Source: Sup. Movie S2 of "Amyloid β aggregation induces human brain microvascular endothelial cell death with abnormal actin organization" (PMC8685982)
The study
The authors culture human primary brain microvascular endothelial cells (hBMECs) on gelatin-coated glass-bottomed wells, add amyloid β 42 with a trace of quantum-dot-labelled amyloid β, and film the cells and the peptide over many hours by inverted microscopy.

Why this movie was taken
It is the control without amyloid β 42. The cells received medium with 0.4% DMSO, the solvent, only. The methods list quantum-dot probe only for the amyloid-treated wells, so no fluorescent marker is expected; the image is a single grey panel that appears to be transmitted light (mode not stated). 20× objective, 37 °C, one image every 10 min, played at 15 frames/s. The printed clock (read as h:min) runs from 00:00 to 24:00. Scale bar 50 µm.

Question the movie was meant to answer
How do the shape, position and behaviour of hBMECs change, if at all, over a day in solvent alone?

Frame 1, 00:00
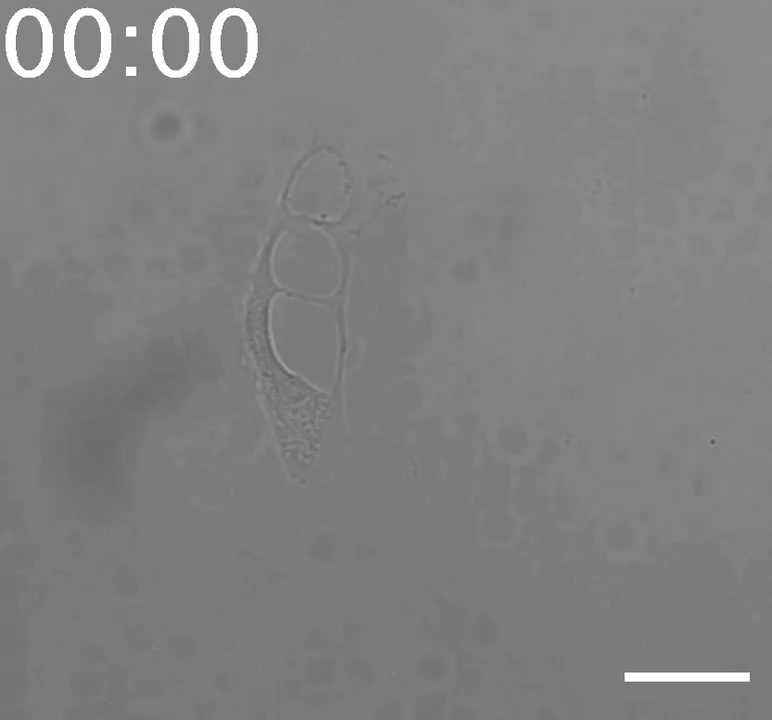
Brain microvascular endothelial cells line cerebral capillaries and, in the body, form the blood-brain barrier: flat cells sealed by tight junctions, with receptors such as LRP1 and RAGE that move amyloid β across or bind it. In culture they adhere to gelatin through integrins, spread by actin-driven protrusion and pull on the substrate with actomyosin. Sparse cells, lacking neighbours to seal against, usually migrate. This control asks what such cells do in 0.4% DMSO alone, so that any effect of amyloid β can be told apart from solvent, culture conditions and ordinary motility.

At the start, one elongated cell, or possibly a tight group of a few, lies isolated, about 130 µm long. Its granular, organelle-rich cytoplasm is gathered at one tapered end and along one flank, while thin cytoplasmic strands enclose three smooth-edged compartments, each roughly 25 to 40 µm across. These could be giant fluid-filled vacuoles, which endothelial cells can form when making lumens or under stress, or openings onto bare substrate framed by stretched cytoplasm; their interiors match the background, so this frame cannot decide. I cannot identify a nucleus with confidence. The cell is attached and spread, but its unusual form precedes any filmed response, so it cannot be assigned to DMSO.

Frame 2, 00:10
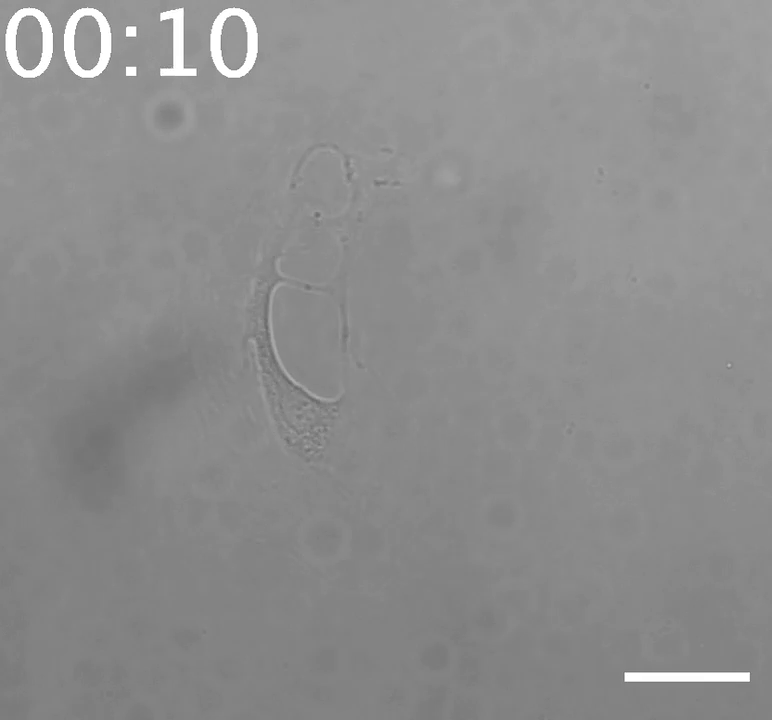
The cell is rearranging its interior rather than migrating. Specks on the surrounding substrate shifted together by about 4 µm, so most of its apparent displacement is field drift. Allowing for that, the largest compartment extended roughly 7 µm into the granular cytoplasm and its pointed end became a smooth, rounded arc, while the strand separating it from the middle compartment stayed nearly in place. The tapered cell tip drew in by perhaps 3 µm, leaving the organelle-rich cytoplasm in a shorter wedge.

A rounded, advancing edge implies a boundary under tension. That fits a swelling vacuole pressed outward by fluid, but also a hole in a thin cell sheet widening as the surrounding sheet pulls its rim outward. In other endothelial cells, transcellular openings widen under membrane tension while an actomyosin cable along the rim resists (PMC5490010). This frame does not separate them. The outlines of the upper compartments look fainter and more beaded, probably because strands are thinning, though a focus change could contribute. Ten minutes without a comparison cannot implicate DMSO.

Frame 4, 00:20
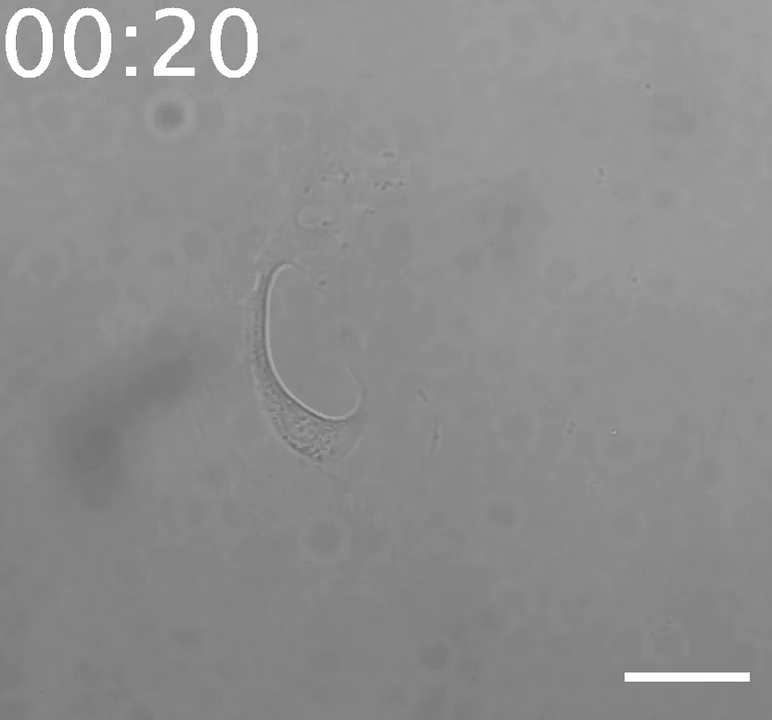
The cell has lost most of its strand framework and drawn its recognisable cytoplasm into a crescent about 80 µm long. The partition beside the largest compartment and the long flanking strand are gone or too thin to see. The upper compartments have lost their outlines, leaving scattered beads and one small ring. The substrate specks barely moved, so this is real remodelling.

The concave border stayed smooth and taut after its enclosure opened, advancing about 7 µm into the granular cytoplasm. A pressurised vacuole should lose its shape once breached, so this favours openings onto substrate, although an invisible membrane could still span the gap. Such arcs form in other adherent cells when actomyosin tension pulls the edge inward between adhesions. The strands probably thinned until they snapped or retracted, and the beads may be membrane left behind.

The tapered end held its place while thin cytoplasm spread roughly 10 µm beside it, so the cell remains attached and active.

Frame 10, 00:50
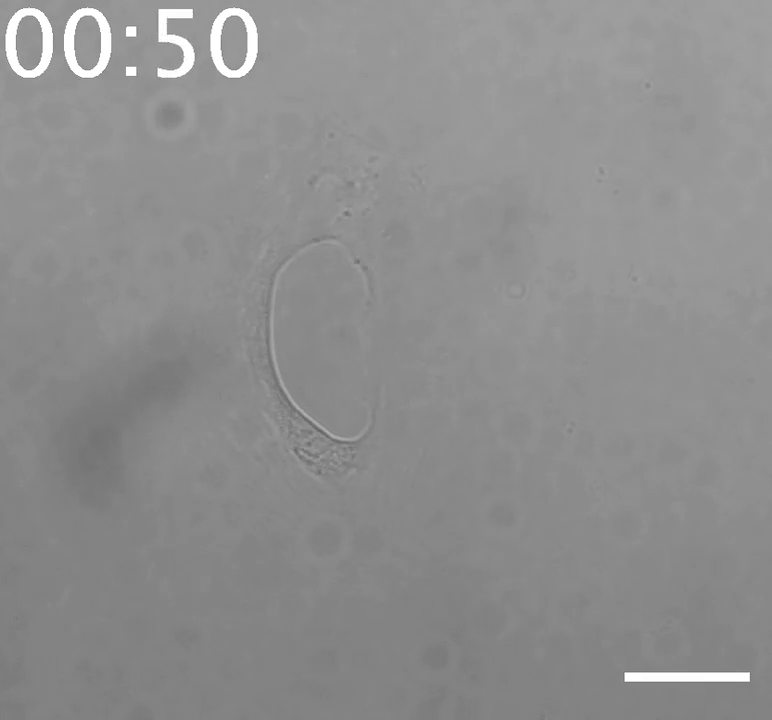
The cell is opening and closing windows in a thin sheet of cytoplasm while staying attached in place. Beyond the crescent, the small ring grew to about 19 µm by 00:30 and 26 µm by 00:40, then was reduced to a beaded arc by 00:50. The large compartment did not expand into the vacated space, so the ring probably resealed rather than merged with it. In other endothelial cells, transcellular openings widen under membrane tension and are closed by actin-driven, lamellipodium-like extensions (PMC5490010); a vacuole that filled and discharged could look similar.

The large compartment lengthened from about 63 to 80 µm, pushing into the granular wedge at one end, and regained a rounded cap and part of its far rim. Its flank now looks thinner and less distinct, as if the cytoplasm were spreading and flattening. The returning rim lies about 12 µm outside the line of the old flanking strand, and the partition has not come back. The partition was probably truly lost, whereas the flank may have bowed outward too thin to see, so the apparent breach is only weak evidence against a vacuole.

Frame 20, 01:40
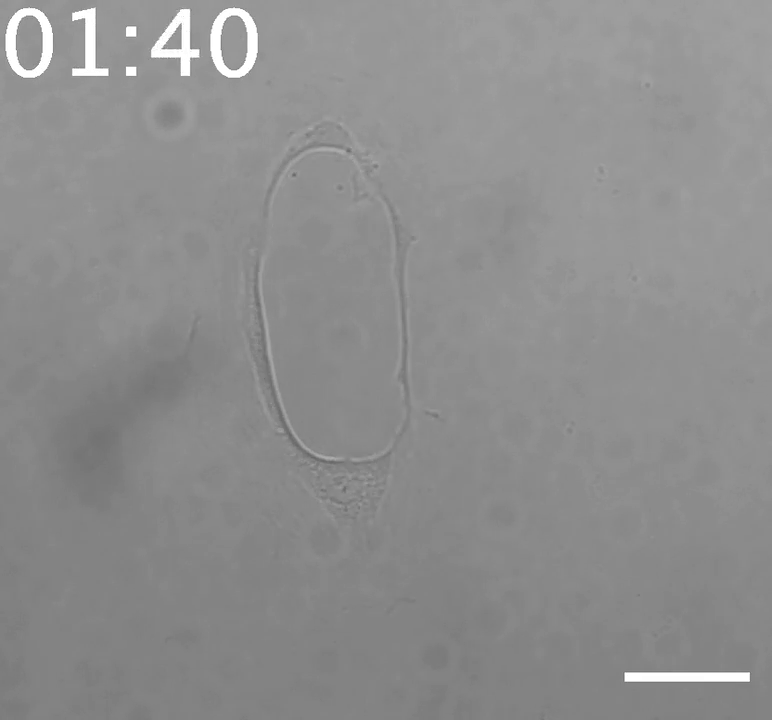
The cell is being remodelled into a thin ring as its central compartment takes over the space. The compartment grew from about 80 by 41 µm to 125 by 58 µm, roughly doubling in area. It lengthened by about 14 µm in the first ten minutes but by only 6 to 7 µm in each of the last two steps, as if the rim were meeting more resistance.

Most growth was away from the granular wedge, into the ground where the small ring had been, so the framework I thought had resealed was overrun or gathered into a compact cap. One flank narrowed and the far rim sharpened, while the wedge's outer tip moved outward about 18 µm with the growing end.

Specks now lie inside the boundary, one fixed for ten minutes. They could be residue on exposed substrate, modestly favouring a tension-widened hole, though specks above or beneath a vacuole would look alike. Brief curved lines well outside the cell are probably ruffles, suggesting thin lamella too flat to see.

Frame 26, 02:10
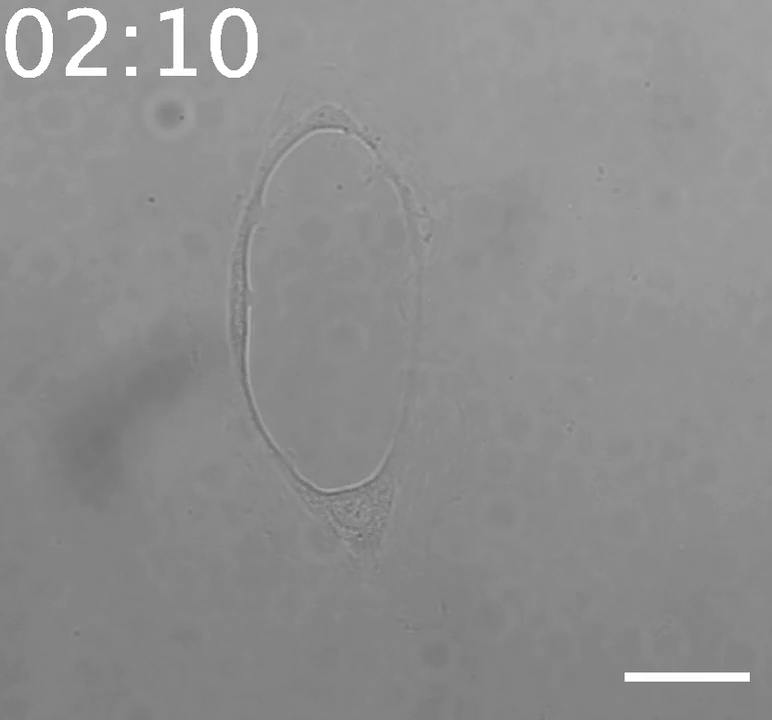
The cell keeps widening its central compartment and packing its thicker cytoplasm into the rim. The compartment lengthened from about 125 to 145 µm and broadened from about 58 to 67 µm, roughly a third more area. Its length grew steadily by 6 to 8 µm every ten minutes, about 4 to 5 µm at the nuclear end and 2 to 3 µm at the far end, so the slower pace reached by 01:40 persisted without a stall.

The far rim first broke up near its upper shoulder, then faded along its middle, yet the remaining boundary stayed smooth and kept expanding. One interior speck never moved as the walls receded, as residue stuck to gelatin would. The interior also stayed about as quiet as bare substrate far from the cell, while the ground just outside the ring kept flickering with moving structure. Together these favour a tension-widened opening over a pressurised vacuole, though a very thin, still membrane could span it. New notches along the granular flank may be adhesion points or small protrusions into the gap.

That flicker and the changing ruffle-like lines outside the ring support a broad, active lamella. The wedge shifted outward about 12 µm, carrying an oval outline that may be the nucleus.

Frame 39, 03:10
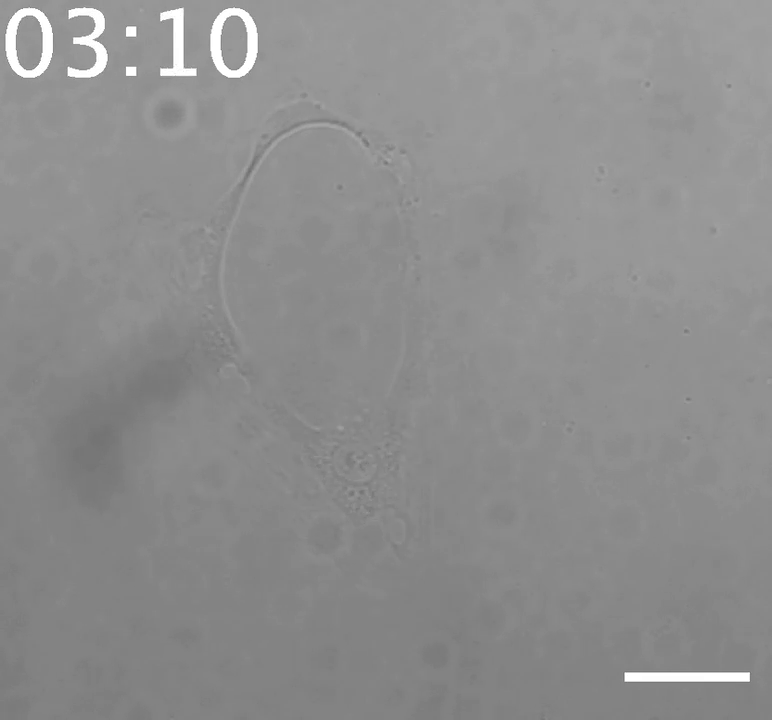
The cell has stopped enlarging its opening and has begun to close it from the nuclear end. The granular wedge held its place until 02:20, then spread inward about 25 µm, slowing by 03:10, so the opening shortened from about 145 to 121 µm. The opposite flank still yielded outward by roughly 10 µm, so area fell only slightly. As the wedge and flank spread, both lost contrast, probably because the cytoplasm flattened. The likely nucleus moved inward with the wedge and now shows a clearer outline.

The flank's notches grew into curved spurs between scalloped arcs by 02:40, merged into one larger spur by 03:00, then vanished, leaving a smooth rim. Such scallops would form where adhesions pin an edge under actomyosin tension, then let go. With the interior speck still fixed, this strengthens the case for an opening onto substrate. The closing end probably advances by actin-driven spreading. The far rim sharpened by 02:30 before fading again, so its earlier fading was not a lasting loss.

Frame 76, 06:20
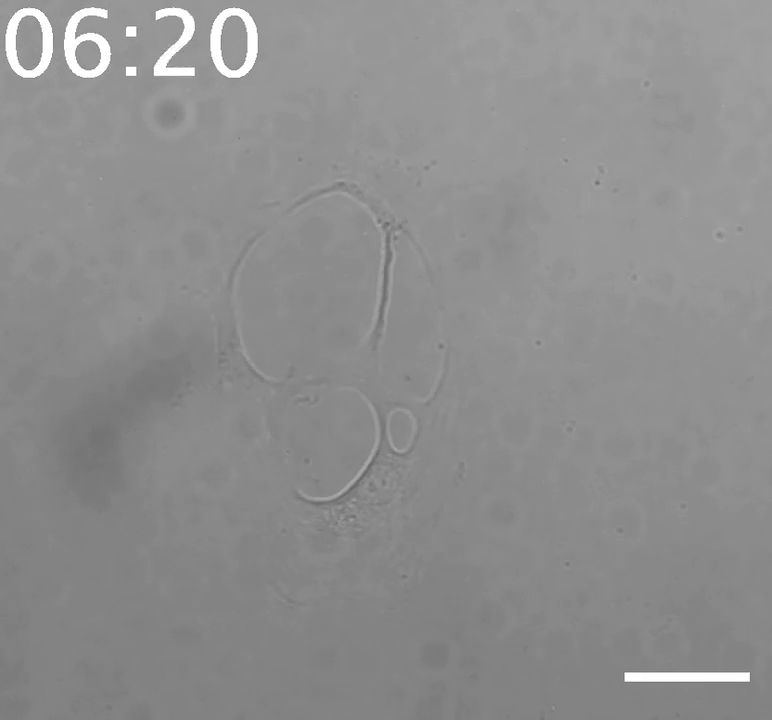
The cell closes much of its single large opening while forming new ones, turning a ring into a strut-linked mesh. The main opening shortened from about 121 µm to 67 µm by 05:20, as its far rim drew in and the nuclear end advanced. From 03:20, scallops and small rounded compartments appeared beside the nucleus and flanks, some growing to about 50 µm long by 05:20.

At 05:50 the struts met in Y-shaped junctions, as cables under balanced tension would. One flank compartment had already lost its outer rim, and by 06:10 it was gone while the strut beside it had swept aside and the main opening had widened into its ground. Loss of tension on one side probably let the main opening expand. By 06:20 most struts had faded and the main compartment was about 76 by 59 µm. One thick strut remains, fading at its end nearest the nucleus.

An interior speck stayed fixed through 06:00, still favouring openings onto substrate, but rings arising in thick cytoplasm revive vacuoles as a source for some. The nuclear cytoplasm is again a crescent, and the cell has barely travelled. Such remodelling in solvent alone means windowed cells cannot by themselves indicate amyloid injury.

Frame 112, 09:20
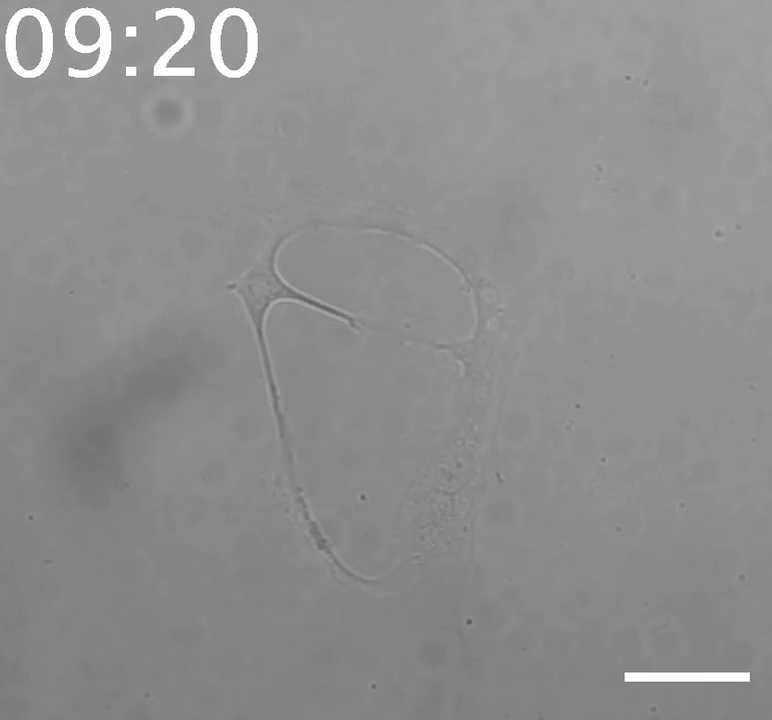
The cell replaces its old main opening with a new one and widens the one beside the nucleus, so its mesh turns over without the cell moving far. From 06:50, small rings appeared in the band between the two openings. By 07:50 a separate window had formed in the flank beside the old opening; cytoplasm then filled the old opening by 08:20, probably by actin-driven spreading, leaving the new window about 33 µm wide. It widened to about 76 µm. The nuclear-end opening grew from about 40 to 110 µm long, pressing the nuclear cytoplasm onto one flank, where it flattened.

The cell also extended a lateral process by 08:10; its tip withdrew about 25 µm after 08:50, leaving a granular three-way junction. As the two windows widened, the granular band between them thinned to a sharp strut, continuous until 09:00. By 09:20 the sharp part had shortened by about 40 µm, leaving only a faint thread across the rest. The strut is probably thinning or peeling back under tension rather than cleanly severed. Because both openings keep their separate outlines, fused pressurised vacuoles seem less likely.

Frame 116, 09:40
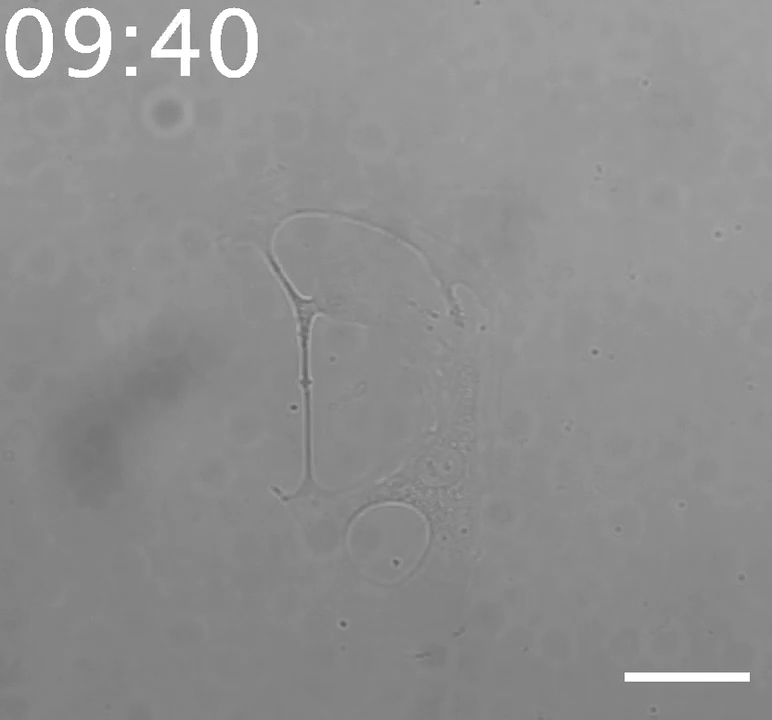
The cell is resetting its mesh: it pulls in the outer flank, shortens the nuclear-end opening and forms a new window beside the nucleus. That opening fell from about 110 to 70 µm long, mostly by 09:30, too abruptly for steady spreading alone, so its far rim probably released and recoiled while thin cytoplasm filled in behind. The three-way junction moved inward about 20 µm as its outer point detached. The flank strand straightened, but a short granular foot near its lower end stayed put, probably a surviving adhesion resisting actomyosin tension.

The thread between the openings was a wavy, granular line at 09:30, as a slack remnant would be, and by 09:40 only a short spur and scattered granules remained. Beyond the nucleus, which held its place, a small ring of about 12 µm widened to 32 µm in ten minutes. Fast growth fits a tension-driven tunnel or a filling vacuole. Several loose specks moved, so the one inside this ring cannot show bare substrate.

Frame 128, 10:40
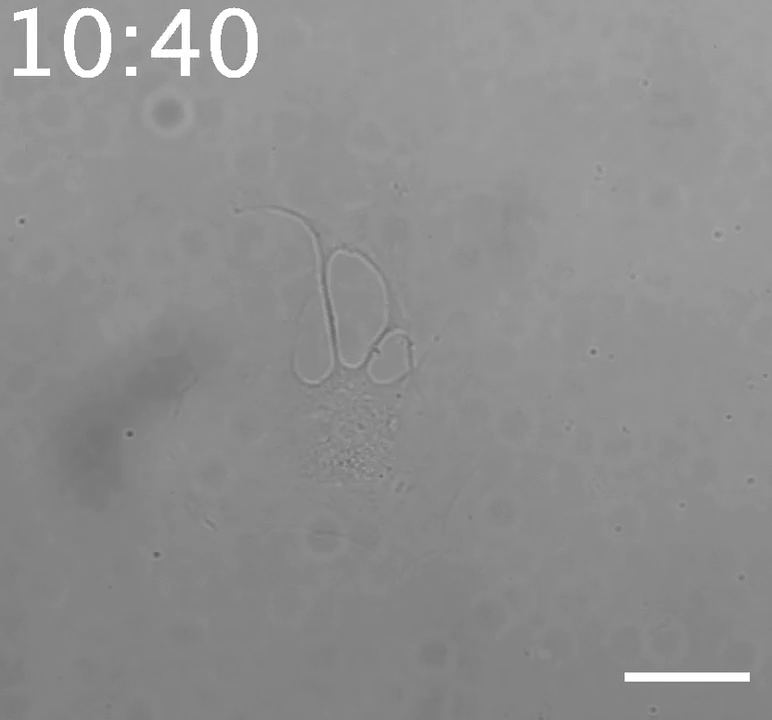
The cell closes most of its windows and carries its thick cytoplasm about 35 to 40 µm across ground the nuclear-end opening had occupied, its clearest translocation so far. The flank strand's surviving foot let go around 10:00. By 10:10 the strand ended in a free spike, and by 10:20 cytoplasm had filled the gap. Losing that anchor probably let actomyosin pull the body across while thin cytoplasm spread ahead of it. The spike fits a rim bordering open substrate better than a vacuole wall.

The small ring beyond the nucleus, about 33 µm wide at 10:00, shrank steadily and was gone by 10:30, as actin-driven resealing would produce, though a draining vacuole could too. New windows opened along the opposite flank, and the upper opening narrowed before rounding out to about 47 by 24 µm. The far process briefly spread, then withdrew to a thin, curved tail. Faint lines beyond the granular mass suggest a broad lamella, so the cell may be polarising.

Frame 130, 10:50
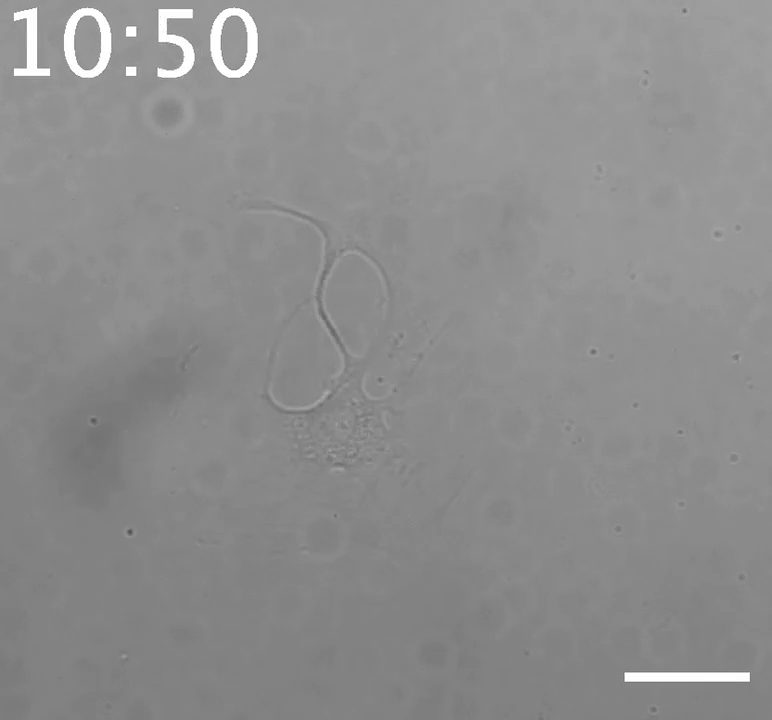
The cell enlarges one window while closing another, and stops moving its body forward. The flank window beside the tail's base doubled in width, from about 15 to 30 µm, and its rounded end pushed roughly 11 µm into the granular cytoplasm, while the middle opening kept nearly the same size. On the opposite flank, the small window lost its upper and outer rim, leaving an arc about 12 µm across beside a few granules. It probably resealed by actin-driven spreading, although thinning of the rim beyond visibility remains possible.

The strut between the two larger openings, nearly straight before, now kinks where the widening window's thin outer rim joins it. Such a bend fits a rim under tension pulling sideways on the strut, though swelling of a compartment could also displace it.

The tail held its reach while its tip broadened into a faint fringe, probably renewed protrusion. With the granular body not advancing, the polarisation I suggested gains no support.

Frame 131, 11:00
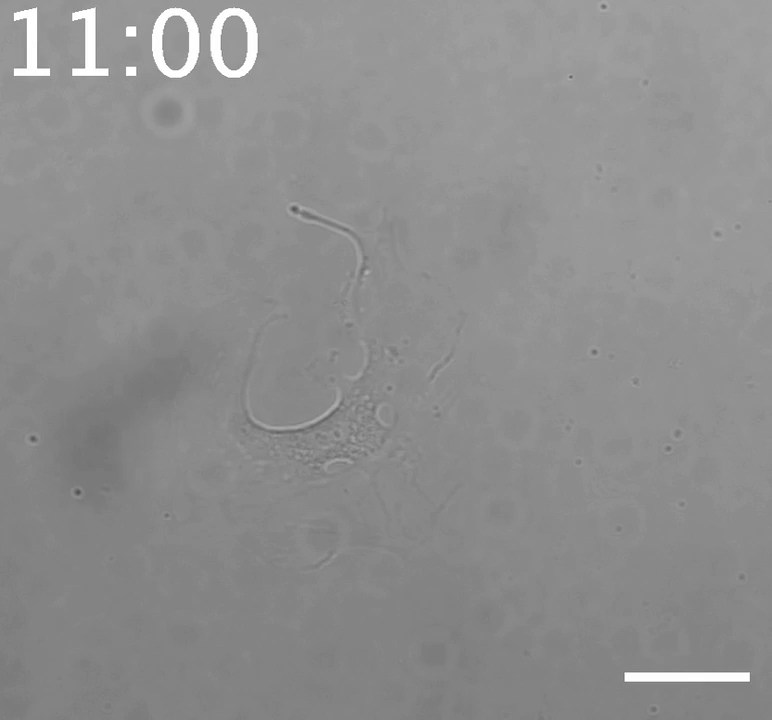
The cell breaks the linkage between its two large windows and recoils, pulling in its tail. The kinked strut is replaced by a few granules and a thin, beaded thread. The flank window's outer rim now ends freely about 25 µm from that thread, while the tail's bend has shifted roughly 14 µm the other way. Separation of the two sides fits rupture of a tense junction better than fading of an intact strut. The tail tip withdrew about 20 µm and its fringe became a compact bulb, so the protrusion I suspected was lost, probably as adhesions released.

The flank window stayed smooth and rounded despite its gap, its rim advancing 7 to 8 µm outward and into the granular cytoplasm, which spread into a crescent. This weakens the pressurised-vacuole reading, although an unseen membrane could bridge the gap. The middle window kept only a short arc; it may have merged with its neighbour or been partly resealed.

A small arc opened at the crescent's outer edge, and new ruffle-like lines beyond suggest active lamella there.

